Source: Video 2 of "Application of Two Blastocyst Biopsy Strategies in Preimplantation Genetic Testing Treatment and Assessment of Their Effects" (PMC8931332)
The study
The authors compare two ways of taking trophectoderm (TE, outer layer) cells from human blastocysts made by ICSI, for genetic testing by sequencing. In Strategy A the zona pellucida (the embryo's outer shell) is opened by laser on day 3 and hatching blastocysts are biopsied; in Strategy B the zona is left intact on day 3 and expanded blastocysts are biopsied on day 5 or 6. They compare embryo development, sequencing results, pregnancies and newborn health.

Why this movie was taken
It illustrates the Strategy B procedure. One live, apparently unstained embryo is seen in transmitted light on a heated micromanipulator. The holding pipette is at left (9 o'clock) and the biopsy pipette at right; a laser is also used. The paper does not explain the yellow circle with a red mark; it is probably the laser aiming overlay. Frame interval, playback speed and scale are not stated, and no clock or scale bar is visible in the frames checked.

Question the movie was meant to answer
How are TE cells taken from an expanded blastocyst whose zona was not opened on day 3, and how do the embryo and its zona look during and after the manipulation?

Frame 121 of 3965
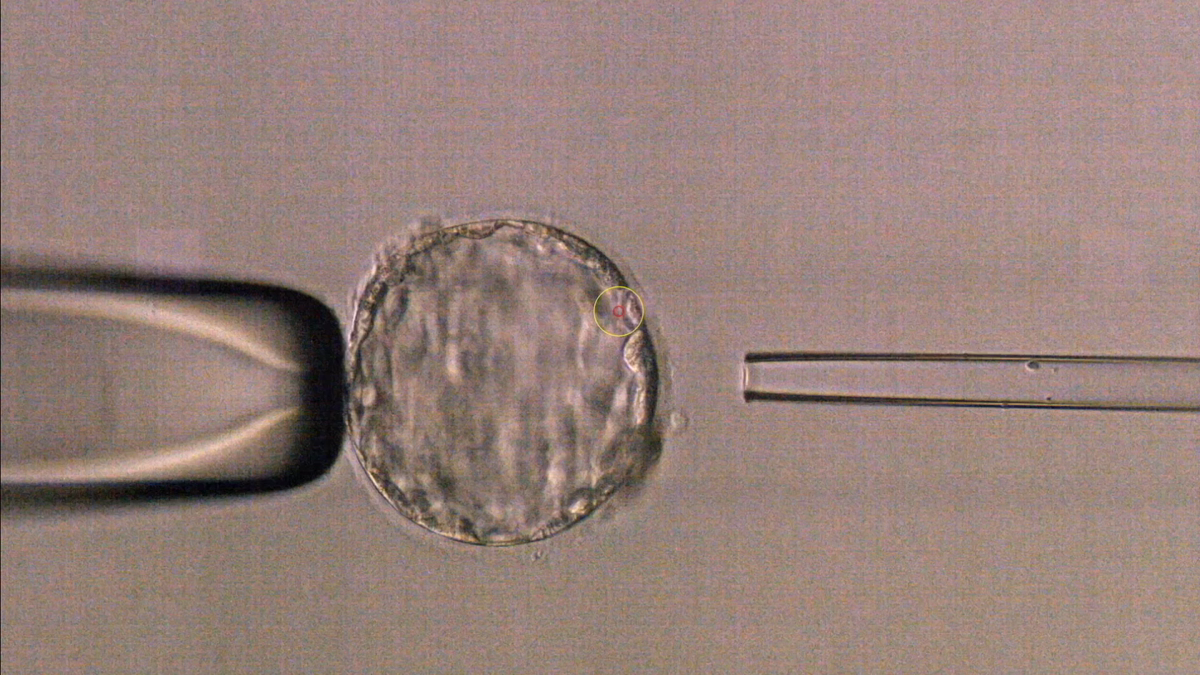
This is a human blastocyst at full expansion, its pressure still held by an intact epithelium. Its outer layer, the trophectoderm (TE), will contribute to the placenta, while the inner cell mass (ICM) gives rise to the fetus. From other work, TE cells pump sodium inward with Na+/K+-ATPase, water follows partly through aquaporins, and tight junctions keep the fluid from leaking out. The fluid-filled blastocoel therefore grows and stretches the zona pellucida, the glycoprotein shell, until it thins.

The frame fits that state: the embryo is round and taut, the TE lies flattened against a thin zona with little or no gap, and cell bodies bulge inward at intervals along the rim. The mottled centre is probably TE cells of the near or far wall seen across the cavity. I cannot identify the ICM with confidence; the darker, thicker patch on the rim facing the biopsy pipette could be ICM, clustered TE or material on the zona.

No cells are herniating and no opening is visible, as expected when the zona was not opened on day 3. The holding pipette steadies the embryo and the biopsy pipette has not touched it. The procedure will test how the sealed, pressurised TE responds once the zona is breached and a few cells are pulled away.

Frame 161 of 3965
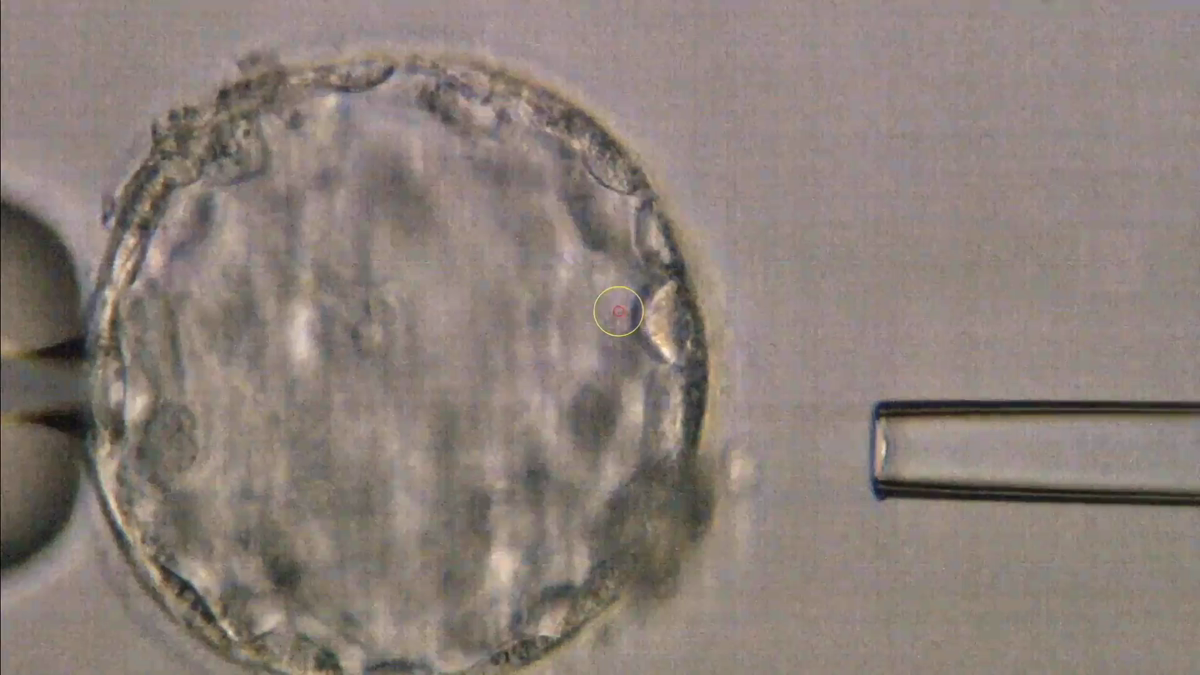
The blastocyst has not visibly changed: the operator has switched to a higher-power objective, and because the biopsy pipette roughly doubles in width along with the embryo, this is not growth. The blastocoel stays inflated, so the TE seal and the zona are still holding its pressure.

The closer view shows the TE better. Along much of the rim its cells are thin, lens-shaped profiles pressed against the zona, as expected of an epithelium stretched by cavity fluid. A few are thicker where the cell body, probably with its nucleus, bulges inward, most clearly in the bright wedge beside the aiming mark. A round, granular body lies inside near the holding pipette; it could be a TE cell seen face-on, a rounded cell or a fragment.

The dark patch near the biopsy pipette now extends beyond the zona's outline, so at least part of it is probably material stuck outside, which weakens the ICM reading. The ICM remains unidentified, and no breach is visible.

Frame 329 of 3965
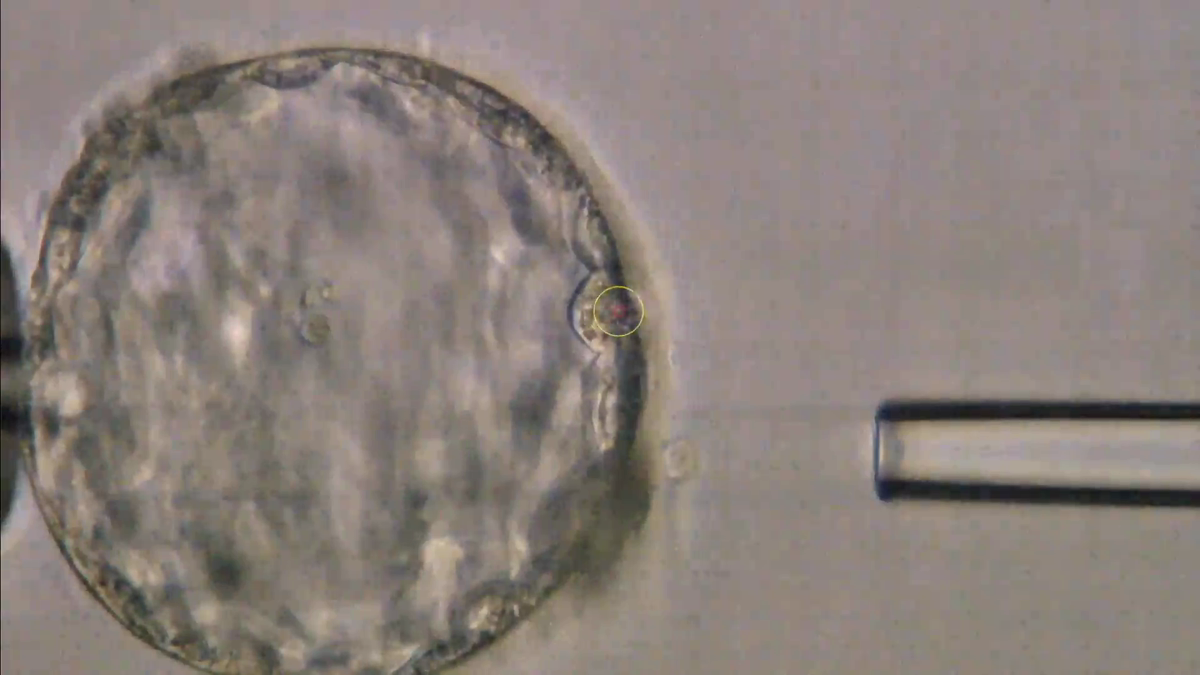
The blastocyst remains sealed and inflated: its diameter is essentially unchanged and the TE still presses against an unbroken zona. The operator has shifted the embryo so that the aiming mark overlaps the zona and the TE cell beneath it, but no opening or loss of cavity fluid shows that the laser has breached the shell.

That TE cell now looks like a rounded dome bulging into the blastocoel rather than a bright wedge. Because the pipettes changed sharpness at the same time, this is probably a new focal plane, not cell contraction. With almost no gap under the zona, heat from a laser pulse here could also reach this cell and its junctions.

The granular body near the holding pipette fades with refocusing, so it lies at another depth, while a small vesicle cluster sharpens near the centre, perhaps fragments. The small sphere beside the dark patch moves with the embryo, suggesting that it is attached outside the zona.

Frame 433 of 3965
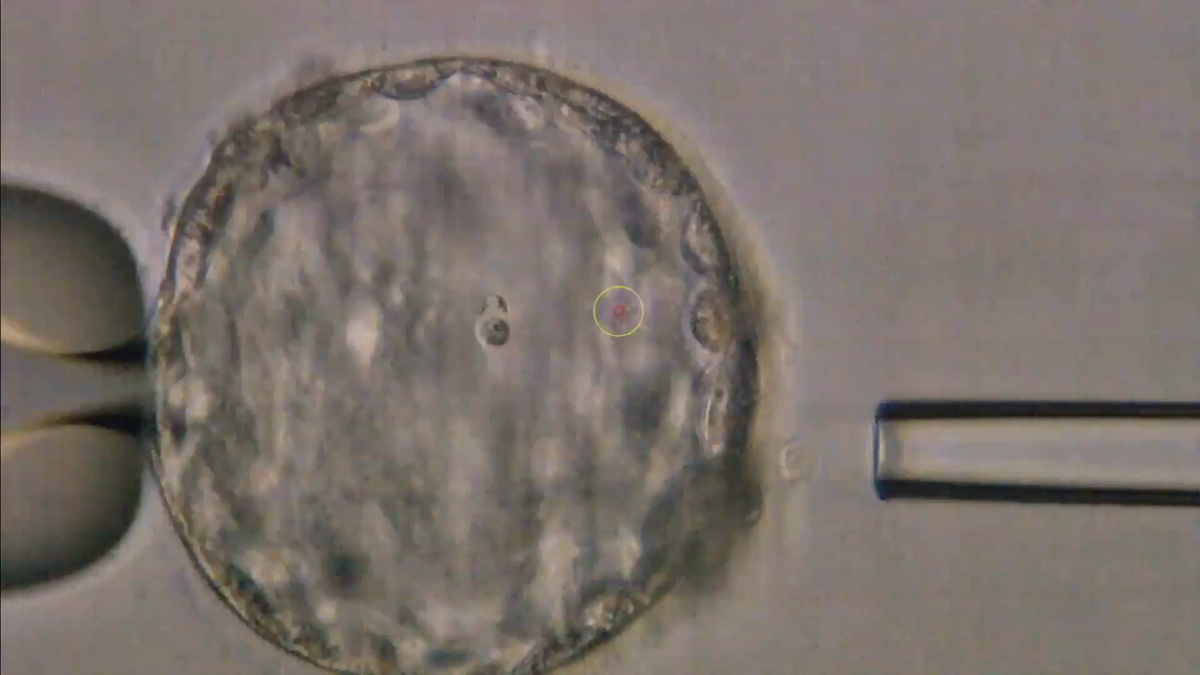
The TE cell under the aiming mark has changed abruptly, while the blastocyst as a whole stays inflated. At the start of the interval its smooth dome gives way to a smaller, darker, granular core inside a paler halo, and it does not recover. The biopsy pipette and neighbouring TE look about as sharp as before, so refocusing alone is a poor explanation. The laser was probably fired here: heat reaching the cell through the thin zona could coagulate its proteins and shrink it. No pulse was caught, and I cannot see a clear gap in the zona.

The blastocoel has not visibly collapsed, so any opening has not yet caused a large leak; neighbouring junctions may still be holding. The operator then moved the holding pipette, and the gripped embryo followed it toward the biopsy pipette as one body.

The small vesicle cluster had kept its place relative to the TE pattern. It starts to move as the cell changes, and by the end has drifted about 8% of the embryo's diameter toward the treated side. A pulse may have freed it or set it moving. It is now not anchored to the wall, and is probably debris floating in the blastocoel, although it could lie outside, above or below the embryo.

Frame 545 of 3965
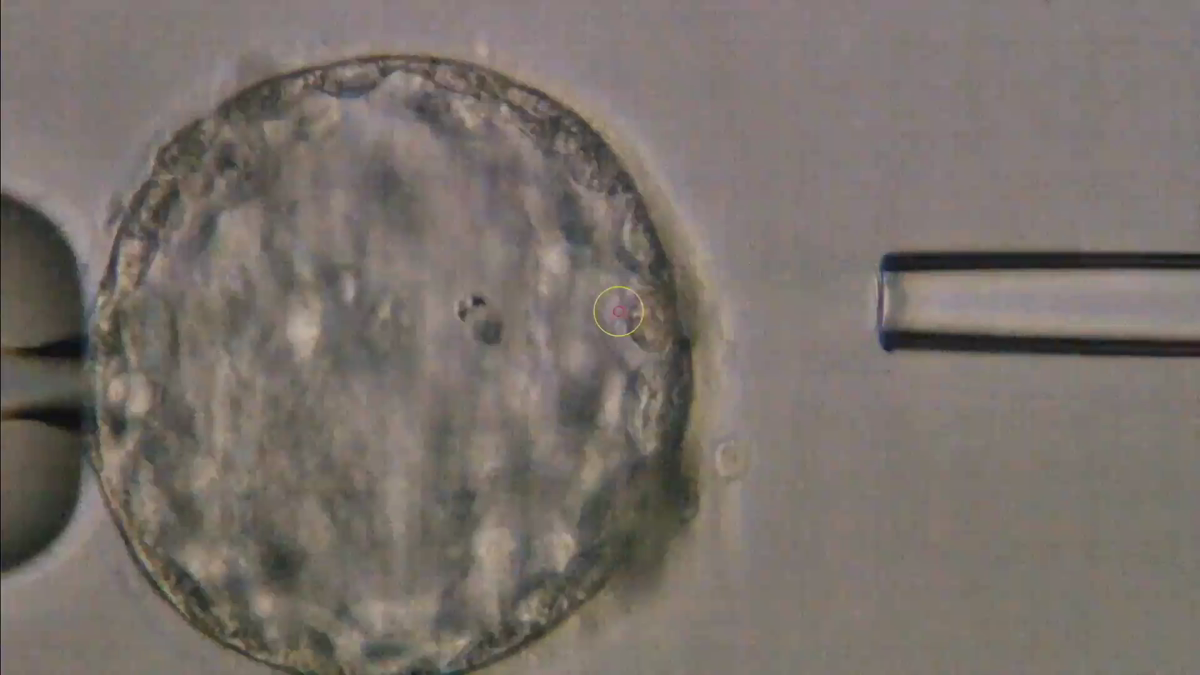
The blastocyst still holds its pressure: its diameter is unchanged within measurement error, and the TE stays pressed to the zona all around. Any opening made near the treated cell is therefore either not fully through or is leaking too slowly to show. That cell remains small, rounded and granular, with no recovery and no clear spread of damage to its neighbours. I still cannot resolve a clean gap in the zona beside it, although faint, blurred material now sits just outside the shell there; it could be escaped contents or debris on the zona.

The vesicle cluster drifts steadily and tumbles, moving about 7% of the embryo's diameter toward the treated side. When the holding pipette draws the embryo back late in the interval, the cluster goes with it, which favours debris floating inside the blastocoel. Fluid drawn to a small leak should speed up as it nears the hole and carry other bodies along, yet the cluster keeps an even pace and fainter bodies nearby stay put. A bulk leak is therefore unlikely to be what moves it; settling or a local current would fit better.

The operator also brings the biopsy pipette nearly level with the treated cell, probably choosing it as the entry point.

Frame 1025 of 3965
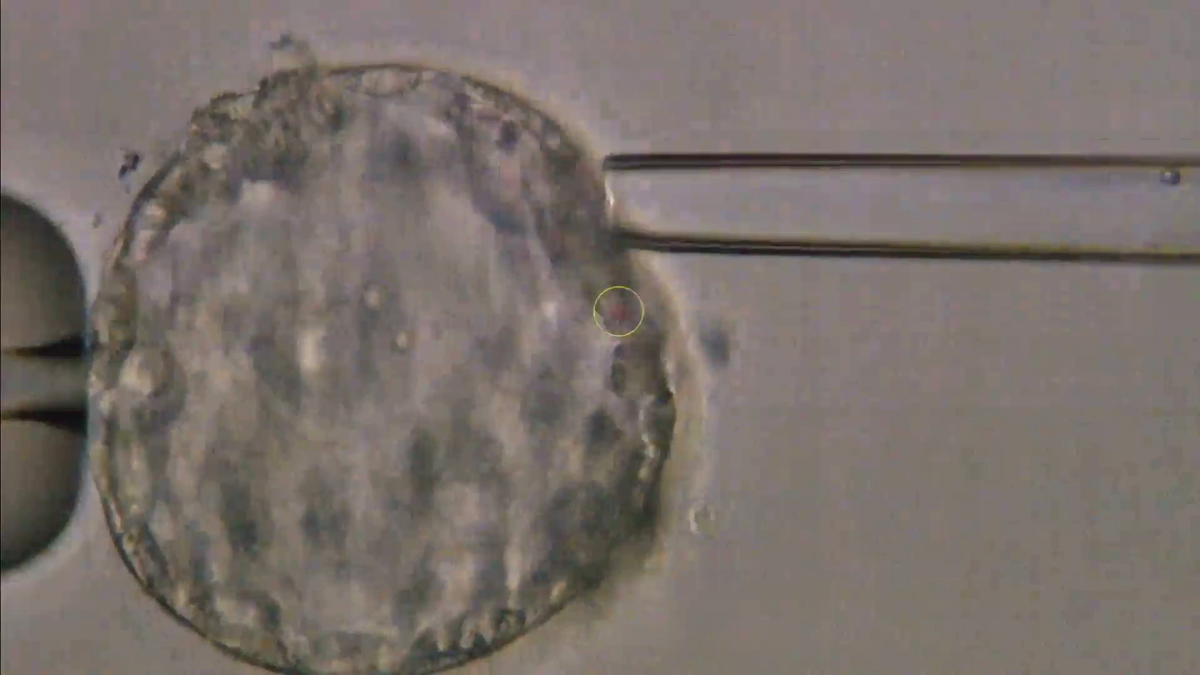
The blastocyst absorbs repeated pushes and rounds up again, as a fluid-filled sphere with a sealed wall should. The biopsy pipette presses near the treated cell and flattens, then dents, the zona and TE together; when it moves on, that wall bulges back out. Little fluid can have escaped, because squeezing would have driven blastocoel fluid through any wide opening, yet the embryo keeps its diameter to within about 3%. Recoil probably comes from cavity pressure and the elastic zona, too quickly to need new ion pumping.

Successive pushes roll the embryo back and forth. The treated cell and the sphere outside the zona swing the same way, so zona and TE turn largely together. By the end the embryo has turned away from the holding-pipette axis and the TE pattern differs, probably from out-of-plane tilt or refocusing as well. The vesicle cluster survives the first contacts, still drifting toward the treated cell while it blurs and fades, so it is probably leaving the focal plane; a second group of small bodies sharpens near the centre and stays almost still until the embryo rolls.

The blurred material outside the zona beside the treated cell condenses into a darker speck. It could have come through a small hole or be debris. No TE cell has entered the pipette, so my idea that the treated cell marked the entry point is weaker; the operator may be repositioning the embryo.

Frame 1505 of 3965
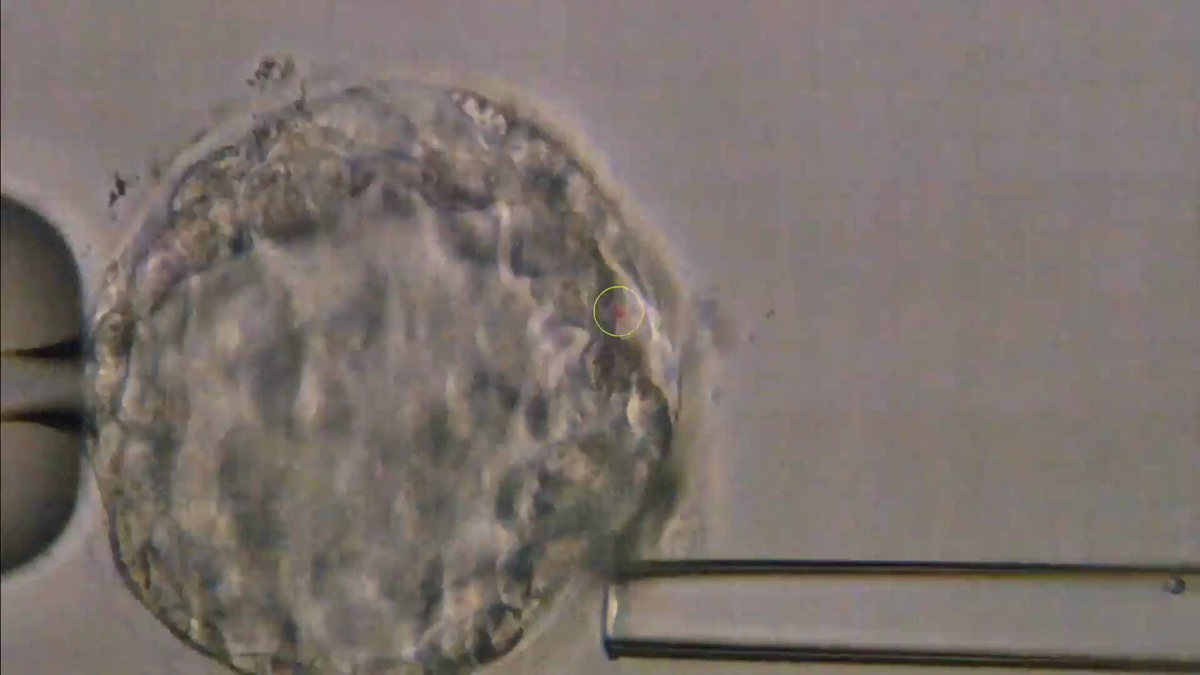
The blastocyst has begun to lose pressure. The TE is pulling away from the zona, opening a narrow gap along the top and the side toward the biopsy pipette, while the zona keeps roughly its former curve. The cavity-facing edge of the TE has moved inward, and its cells look thicker and more crowded. As wall tension falls, cells of unchanged volume should shorten along the surface and grow taller; the broad thick band along the top could also include ICM.

The order suggests that strain opened a weakened spot. The wall lies flush before a deep push, rounds up after it, and then shows a first bright slit right beside the treated cell; with further pushes the slit widens and spreads over the top. Squeezing probably forced blastocoel fluid through junctions weakened by heat, though actomyosin contraction in the TE could contribute. In other work, one laser shot at a TE cell junction is enough to release the fluid and shrink the blastocyst (PMC9216213). The fluid could collect under the zona, so the gap proves a leaking TE, not a breached shell.

The detachment is uneven: the TE opposite still lies against the zona. No cells have visibly entered the pipette, which now presses lower on the embryo's flank. The second group of small bodies also moves toward the treated side before disappearing. Specks float just outside the zona there, but whether they came through it cannot be told.

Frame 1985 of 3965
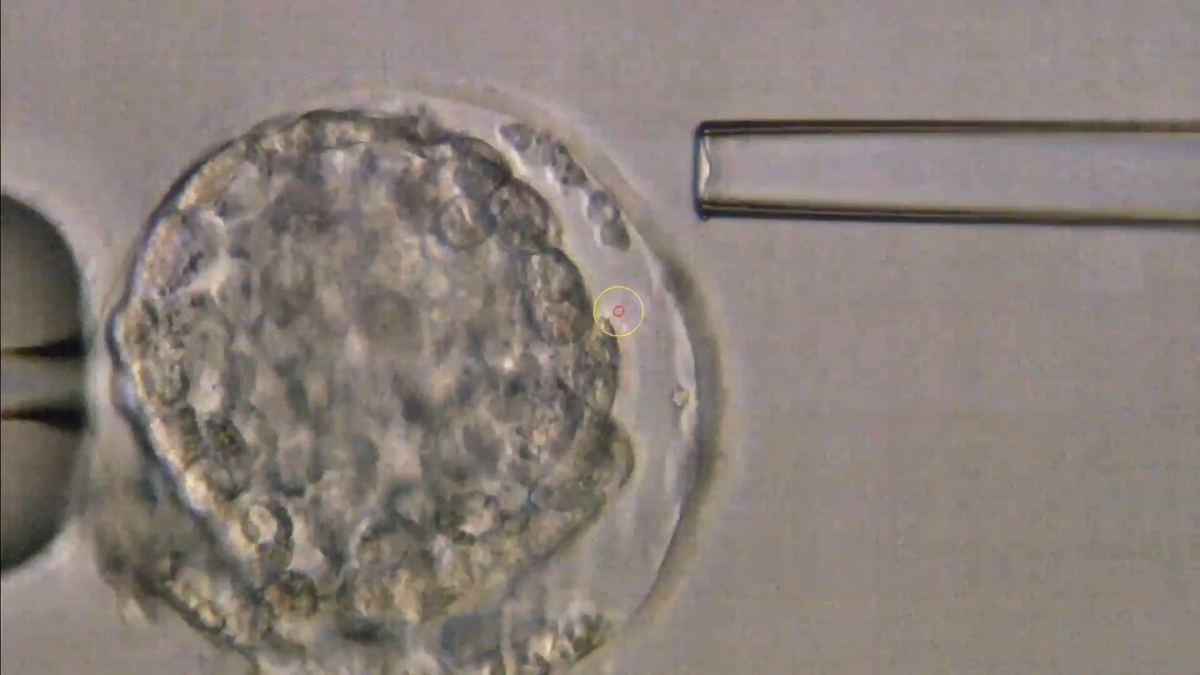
The blastocyst is collapsing inside its shell: the trophectoderm (TE) has shrunk by roughly an eighth in width, while the zona keeps about its former size, so a wide crescent now separates them facing the biopsy pipette. The blastocoel is therefore leaking fluid faster than the TE can pump it back. The gap first widened unevenly, with a lower patch of TE still held against the zona; after the embryo was turned and deeply dented, the TE edge is freed and rounded.

TE cells along that edge now bulge as separate domes, as expected when wall tension falls. Cortical actomyosin probably helps to compact them, but elastic recoil could also contribute. Small granular bodies remain under the zona, probably fragments or cells left behind as the TE withdrew.

The zona passes water and small solutes, so the crescent does not prove a breach. The clearance could spare TE cells from a later laser pulse. No cells have visibly been aspirated.

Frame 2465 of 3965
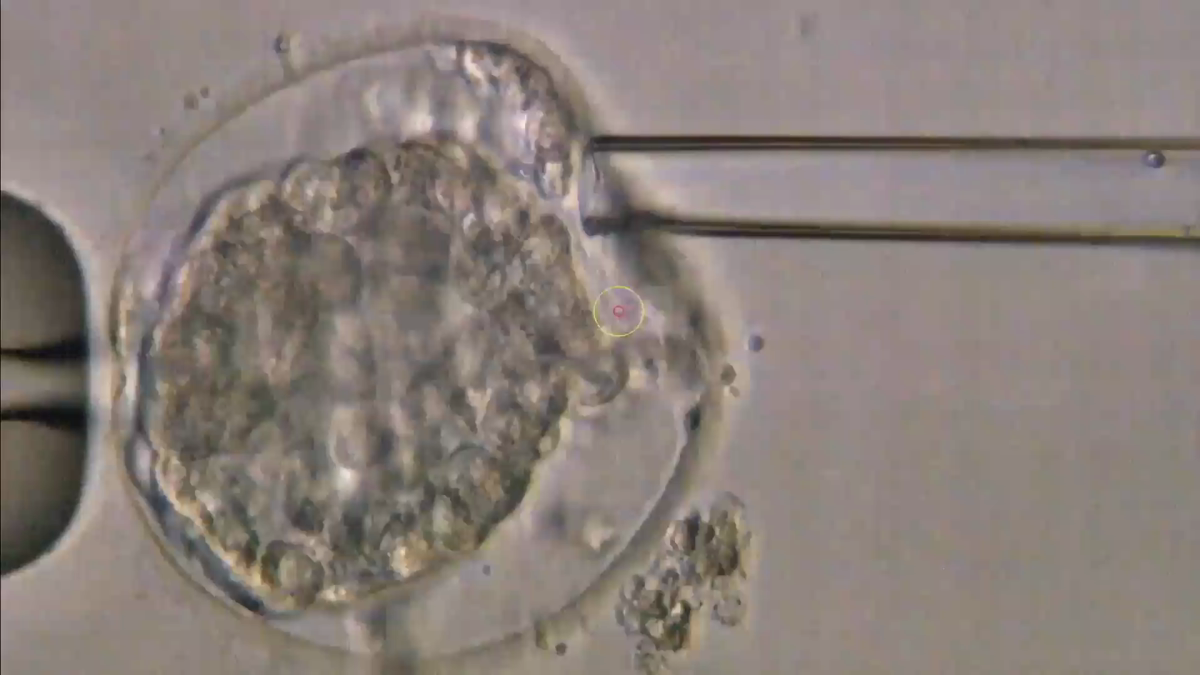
The blastocyst has collapsed further, and its TE has now withdrawn from the zona around most of its circumference. Its outline shrinks by roughly another tenth early on, then changes little while the operator releases, turns and re-grips the embryo. Turning and refocusing make that figure rough, but the plateau suggests that the leak is slowing as cavity pressure falls. The TE has not visibly re-expanded, so its ion pumping is not refilling the blastocoel on this timescale.

The slack zona now buckles where the biopsy pipette presses, carrying the pipette tip toward the TE. This looks like a dent; I see no clear breach or cells drawn inside. Below the tip, one rounded TE cell protrudes into the gap, perhaps a remaining tether.

The dark material outside the shell resolves into a cluster of small granular bodies and swings from the holding side to the biopsy side during turning. It is probably leftover cumulus or corona cells stuck to the zona, strengthening the earlier doubt that the dark patch was ICM.

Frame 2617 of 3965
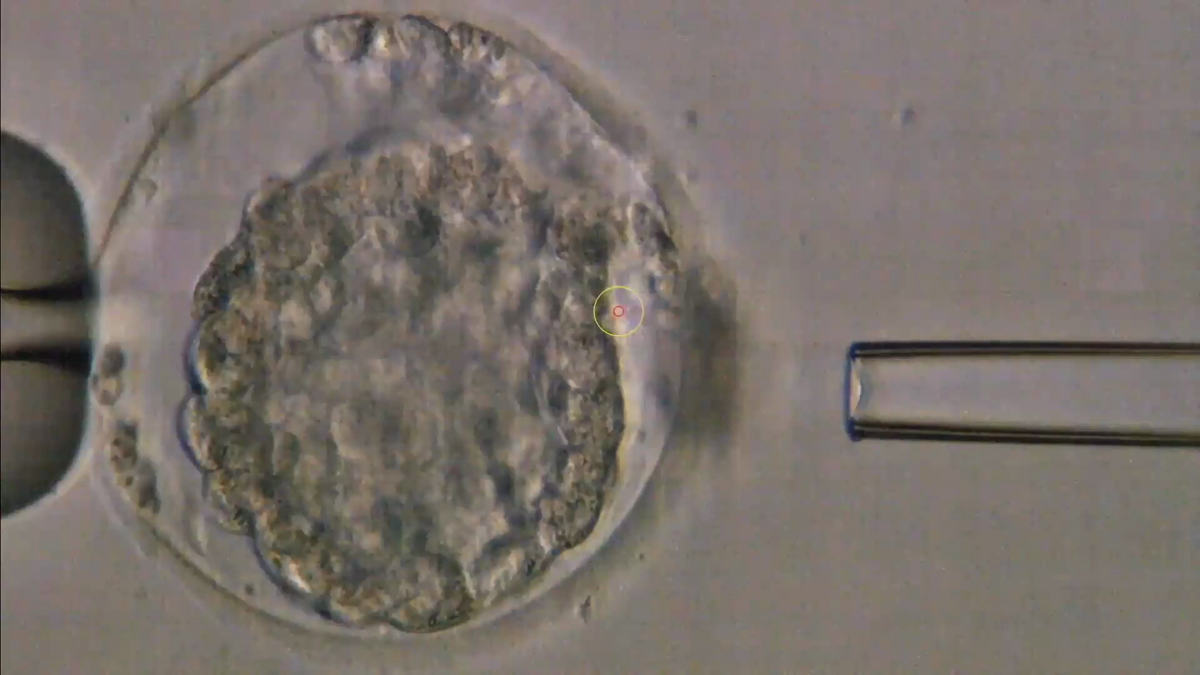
The zona springs back to a smooth, round shell as soon as the biopsy pipette withdraws, while the TE inside stays collapsed; the operator then releases, turns and re-grips the embryo. The slack shell has therefore recovered with little pressure from the blastocoel, so its own elastic glycoprotein network probably supplied more of the earlier recoil than I credited. It also confirms that the previous buckle was a dent; no breach is visible.

The TE body keeps about the same size, allowing for turning and refocusing, so leak and pumping are near balance or both slow. Its wall now reads as a thick, cobbled band around a paler interior, suggesting relaxed, taller cells around some remaining cavity.

A row of rounded cells or fragments stays against the inner zona, well separated from the TE. They are probably cells excluded earlier or left behind during withdrawal. Near the aiming mark, a small clump appears to bridge TE and zona, a possible tether. The embryo is then shifted so the mark lies over the gap, where a pulse could spare more TE, but none is visible.

